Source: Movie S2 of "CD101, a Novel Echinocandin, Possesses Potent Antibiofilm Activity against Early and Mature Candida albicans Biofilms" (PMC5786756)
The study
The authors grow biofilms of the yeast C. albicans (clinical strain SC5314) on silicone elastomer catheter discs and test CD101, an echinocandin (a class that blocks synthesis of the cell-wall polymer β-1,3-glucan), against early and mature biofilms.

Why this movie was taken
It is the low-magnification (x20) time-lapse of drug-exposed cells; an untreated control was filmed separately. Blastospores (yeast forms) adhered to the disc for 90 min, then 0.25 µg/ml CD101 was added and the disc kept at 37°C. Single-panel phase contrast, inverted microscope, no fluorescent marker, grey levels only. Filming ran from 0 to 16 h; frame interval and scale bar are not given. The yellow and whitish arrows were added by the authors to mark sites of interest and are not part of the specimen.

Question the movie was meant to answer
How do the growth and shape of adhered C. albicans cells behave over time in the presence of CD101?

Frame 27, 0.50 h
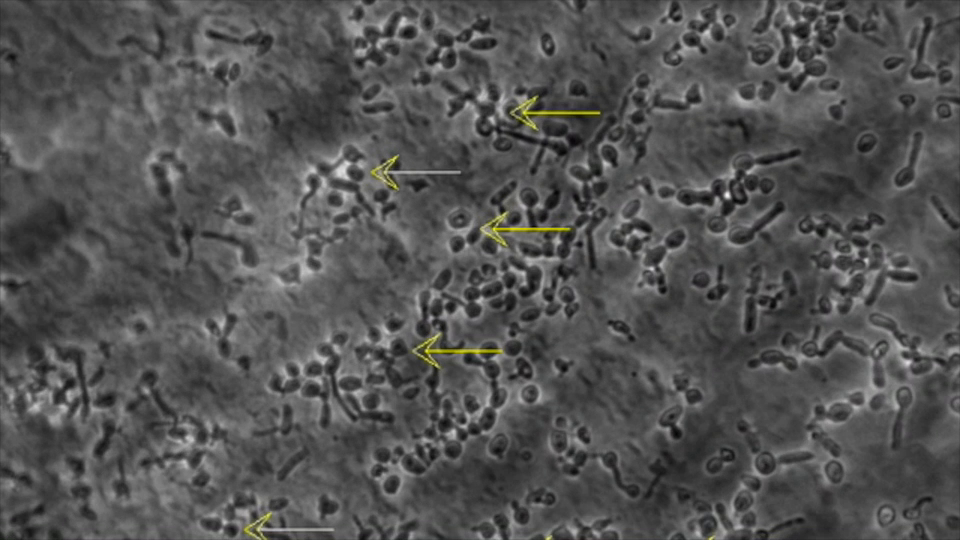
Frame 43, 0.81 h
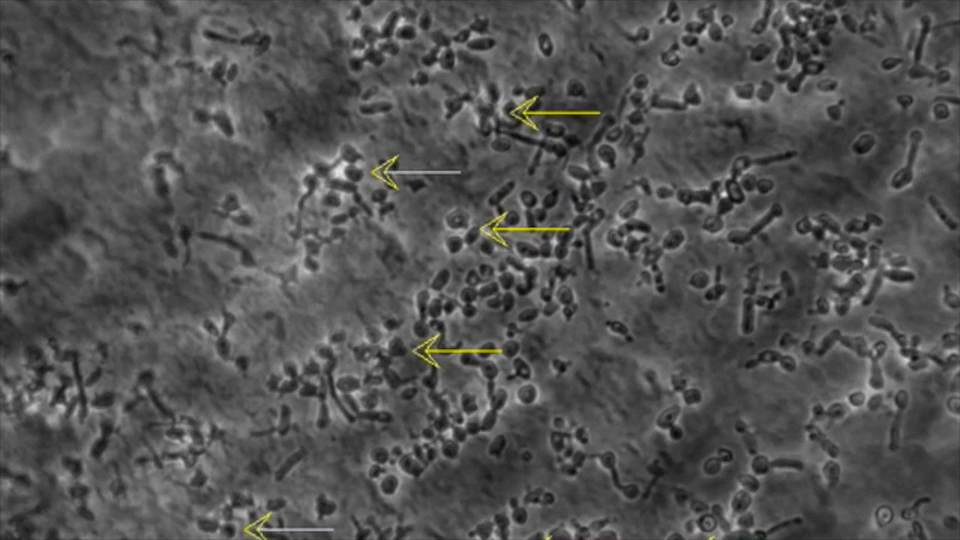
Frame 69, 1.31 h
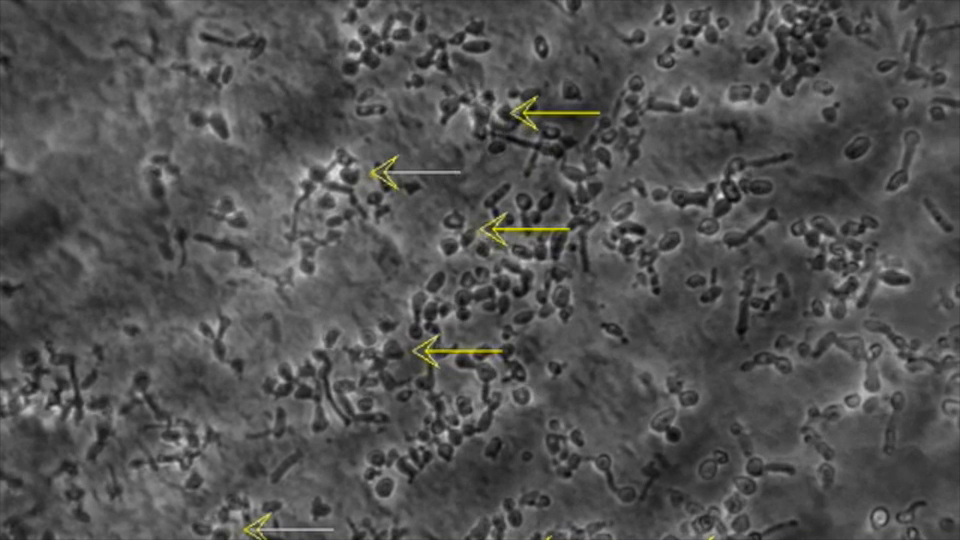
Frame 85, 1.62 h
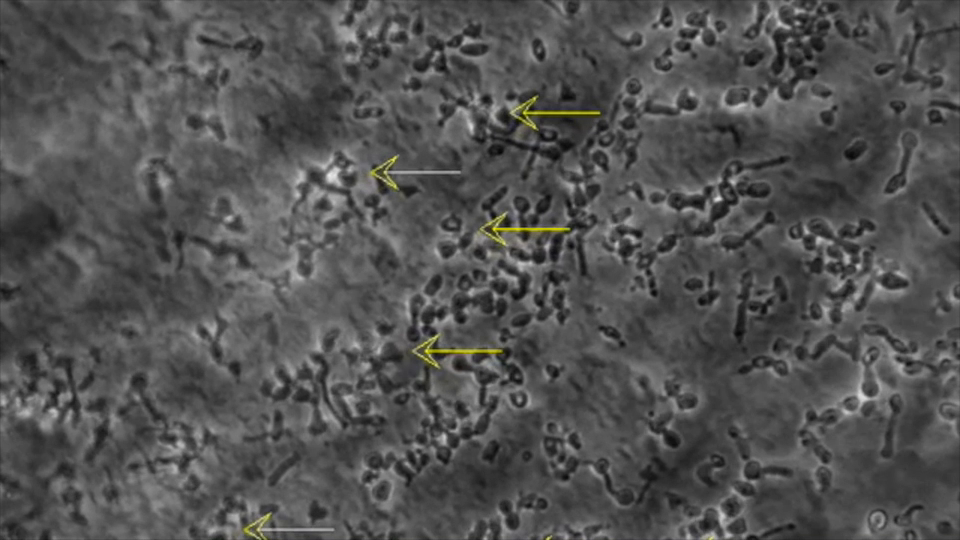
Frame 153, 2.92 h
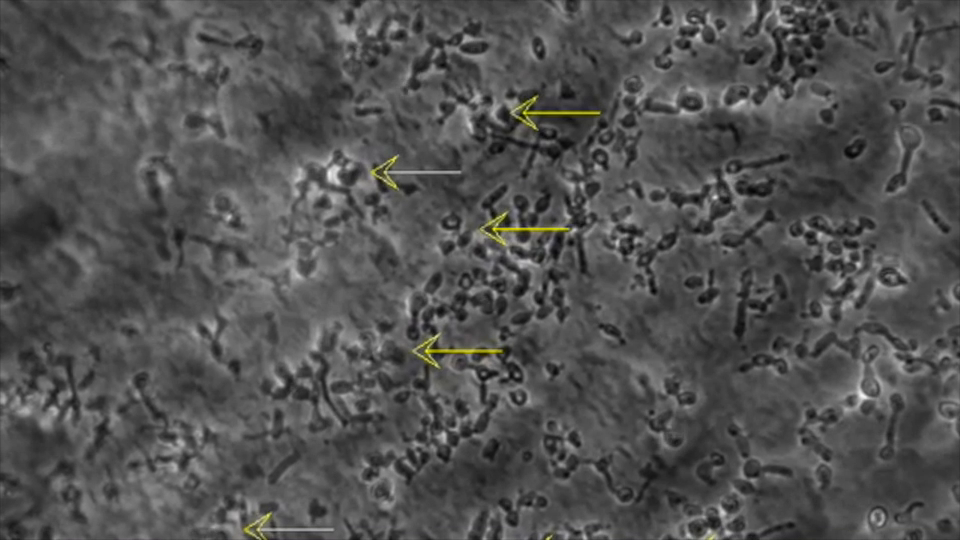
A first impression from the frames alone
Germ-tube tip balloons for more than two hours after its own mother has collapsed. Seen: the tip rounds from about 0.65 h. The mother narrows and notches near 1.15 h. The tip keeps widening to a little over twice its original outline until about 3.4-3.6 h, then recoils to a small ring by 3.9 h. The shaft stays narrow throughout. Established: one fluid-filled compartment has one turgor pressure, and growth machinery is concentrated at the apex. Inference: mother and tip were hydraulically separate by about 1.15 h, through a septum, a plugged septal pore or a contracted protoplast. Sub-compartments of one filament can then die at different times. Vacuole expansion in the tip could also drive the swelling.

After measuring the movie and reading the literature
Germ tube keeps swelling after its mother collapses
In 2 of 8 mother-and-tube pairs that could be scored in a film of Candida under a wall-blocking antifungal, the mother cell shrank or caved in first and the tip of its germ tube went on ballooning for more than two hours, which suggests, but does not prove, that the two ends were already sealed off from each other.

No septum stain or viability dye exists for these cells, and untreated pairs were not scored, so why mother and tube part company is untested. What can be said is the order of events, in 2 of 8 scorable pairs in this movie.

Echinocandins block β-1,3-glucan synthesis, so a wall still being built may give way under turgor. The source paper reports bulging cells and bursting tips. Do a short germ tube and its mother fail as one cell or two?

In the isolated germ tube at the right they fail in sequence. The mother swells from 228 to 275 pixels of area and by 1.15 h is notched, permanently. The notch appears at a step when the whole field also changes, so its abruptness is less certain than its existence. The tip shows no setback: its outer width rises smoothly from about 14-15 to 24.5 pixels by 3.6 h while the shaft stays at 7. At 3.7-3.9 h it turns refractile and contracts slightly, not through a focus jump. The first reader's 'small ring' exaggerates this.

A second pair does likewise: its mother narrows from 15.8 to 13.2 pixels by 0.5 h and its bulb grows from 10.9 to 18.9 by 3.2 h. In the x63 movie, one of three inspected pairs shows a mother collapsing in one step while its bulb persists and turns bright two steps later, though without measurable further growth. The other pairs vary: both ends together, no swelling, or tip first.

A notched wall should not hold turgor, so separate compartments are the likeliest reading for these two pairs. Two supporting arguments proved weaker than they looked. By halo edges the tip gained over twice the mother's volume, but by the dark ring, poorly fitted, only about half of it. The shaft paled when the tip failed, hinting that it belonged to the tip's compartment, but only to its early level, and the second pair shows no such step. Whether a septum, a closed pore or a retracted protoplast made the seal, and whether before or because of the mother's failure, cannot be told.

The untreated movie, seen at eight whole-field frames, shows elongating hyphae without evident ballooning; that is not a matched control. The source passages, Fig 5 and legends do not describe the order. The nearest paper opened shows compartments of Aspergillus hyphae lysing at different times under caspofungin. What is left as new is small: two young C. albicans germ tubes failing mother first. A septum stain with a membrane-integrity dye, in treated and untreated pairs, would decide it.

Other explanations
A. One compartment, mother contents pushed into the tip. For: with dark-ring widths the gain (about 1,300 px3) is less than the mother's whole volume. Against: tip A shows no jump at the notch, the mother was itself swelling one step before, and its area fell only about 20%. 10%.
B. Protoplast retraction, or a pore that closes only when the mother fails. Not excluded; both still give separate compartments, but not ones that existed beforehand.
C. Notch is tilt or focus. For: it appears at a whole-field change step. Against: it persists at later sharp frames and for 15 h. 7%.
D. Vacuole expansion drives the tip. The pale balloon beside a dark shaft fits it; phase shade-off of a sphere looks similar. Cannot tell.
E. Local wall buckling or partial wall detachment with turgor kept. 10%.
F. Held frames. Real, but cannot create an order lasting about 16 image steps. Excluded.

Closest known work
Nearest: PMC12884456 (opened, passages), microfluidic caspofungin on A. fumigatus and C. albicans. In one A. fumigatus hypha apical and subapical compartments lyse at different times (03:45 and 05:00), with regrowth from a branch septum into the lysed basal compartment holding the mother spore; germlings without septa showed no residual growth once lysed. C. albicans tips lyse from 4 h and surviving parts switch to budding. Same: compartment-by-compartment failure under an echinocandin. Left as new: two young C. albicans germ tubes whose mother fails first while the tip balloons on.
PMC11482207 (opened, passages): C. albicans filaments in macrophages; compartments swell and are scored for death one by one. Differs: phagosome stress, no drug, no mother-first order in the passages read.
PMC11069582 (abstract excerpt only): echinocandins repeatedly lyse Aspergillus apical compartments.
PMC5519613 (abstract only): A. niger apical compartments grow on after the second compartment is cut, less often without Woronin bodies.
PMC5610538 could not be opened. Kaneko et al., micafungin on Candida biofilm, was not found.

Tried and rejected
Rejected: global focus or illumination jump at the tip's failure. Not rejected outright, only weakened: mother-to-tip transfer, because the volume test depends on edge choice.
Discarded measurements: tip widths before frame 53; circle fits at 35-53, ring diameters at many frames, and outer fits at 203, 237, 401 and 833; first S3 bulb width, saturated at 27.5 px, and one S3 mother misfit at frame 21, bulb re-measured in a check.
Against the reading: pair B's bulb shows no measured contraction at its refractile step (18.4, 18.2, 18.9 px) and its shaft no step; P1's bulb does not measurably grow after the mother fails; tips A and B turn refractile in the same step, 195, so a shared local disturbance is possible.
Other pairs: C, mother darkens at about frame 43 and a small tip bulb appears by 119, unmeasured; D, mother shrinks, tube does not swell; E and H, both ends change within about one or two sampled frames; F, no swelling; I, tip bulges first, mother changes by about 119. S3: P2 nearly simultaneous; P3 bulb swells while its mother fades from view, not measured. The earlier wording that mother-first is 'common' is withdrawn.

